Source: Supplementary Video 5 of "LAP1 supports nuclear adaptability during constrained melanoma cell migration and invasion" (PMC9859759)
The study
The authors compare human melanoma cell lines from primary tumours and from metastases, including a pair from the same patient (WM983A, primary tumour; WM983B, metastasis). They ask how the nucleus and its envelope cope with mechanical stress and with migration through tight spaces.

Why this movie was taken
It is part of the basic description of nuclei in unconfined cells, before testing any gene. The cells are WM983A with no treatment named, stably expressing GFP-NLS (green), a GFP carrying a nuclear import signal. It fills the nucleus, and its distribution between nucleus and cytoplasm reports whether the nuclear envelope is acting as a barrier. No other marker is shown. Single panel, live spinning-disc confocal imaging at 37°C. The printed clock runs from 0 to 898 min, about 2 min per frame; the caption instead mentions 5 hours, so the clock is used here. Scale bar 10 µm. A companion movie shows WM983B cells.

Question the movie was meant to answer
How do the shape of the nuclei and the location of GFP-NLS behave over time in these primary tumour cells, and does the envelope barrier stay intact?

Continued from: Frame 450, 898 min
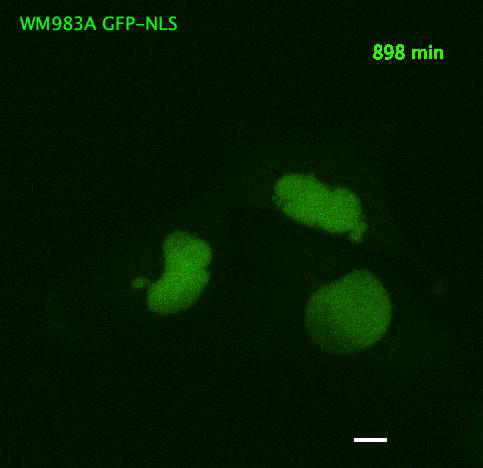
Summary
These melanoma cells concentrate GFP-NLS in the nucleus by importing it faster than it leaks, which requires a closed envelope. Meanwhile the moving cells, probably through actomyosin and microtubules, pull, bend and turn their nuclei. At 0 min a lobed cluster lies near a smooth, dim oval nucleus; by 206–286 min the cluster proves to be two nuclei in separate cells. One of these, the lobed nucleus, leaks repeatedly: faintly at 62–64 min, widely at 242–244 min with recovery by 286 min, in three pulses at 356, 362 and 372 min, and faintly again at 468 and 872 min. It refills each time and keeps its lobes and buds to 898 min. The other becomes kidney-shaped, carries a small bleb and repeatedly turns its hollow, notably at 384–450 and 624–662 min. Nuclei jump abruptly, for example at 480, 612, 624–626, 742, 794 and 872 min, probably as adhesions release. The dim nucleus, probably the original oval one, spreads and dims between jumps, then compacts and brightens, without leaking.

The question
The barrier usually holds, but in one of these unconfined primary tumour cells it fails and recovers several times without imposed confinement. Nuclear shape is varied and changeable: smooth, kidney-shaped and lobed nuclei coexist (0, 350, 740 and 898 min), and all deform. At the largest spill, the lobed nucleus loses nearly half its signal within 2 min; the 356–372 min series is smaller, and the leaks at 62, 468 and 872 min are slight and short. No matching nuclear dimming with cytoplasmic rise occurs in the kidney-shaped or dim nuclei. Only three nuclei are followed for long, some leave view, and tiny leaks could be missed, so rupture frequency cannot be estimated. The companion movie shows a metastatic WM983B nucleus also losing and regaining its reporter, but single cells cannot compare the two lines.

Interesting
First, all visible leaks come from the most strongly lobed nucleus, and resealing does not smooth it. Its lobes may mark weak lamina, or an imperfect repair may reopen (moderate confidence that this nucleus is fragile, low for the cause). Lamin-deficient fibroblasts also show repeated rupture–repair cycles, but there ruptures did not track with blebs (PMC7529418). Imaging lamin A/C, lamin B1 and a rupture marker such as cGAS across many nuclei would test this; a lasting mark would show whether the same site reopens.

Second, the kidney-shaped nucleus keeps a small GFP-NLS-filled bleb for hours, with a neck clear by 522 min, and this nucleus never visibly leaks. The bleb probably shares the nuclear interior (fairly high confidence), though whether it holds chromatin is unknown. Photobleaching the bleb would test continuity; DNA and lamin labels would show its contents.

Third, this nucleus often turns its hollow before advancing, perhaps because the centrosome sits there and directs the turn (moderate confidence, with exceptions). Centrosome and microtubule labels, plus dynein or LINC disruption, would test it. Laser-cutting cell contacts could separately test whether the abrupt jumps are adhesion releases; at 742 min an unrecorded gap remains possible.

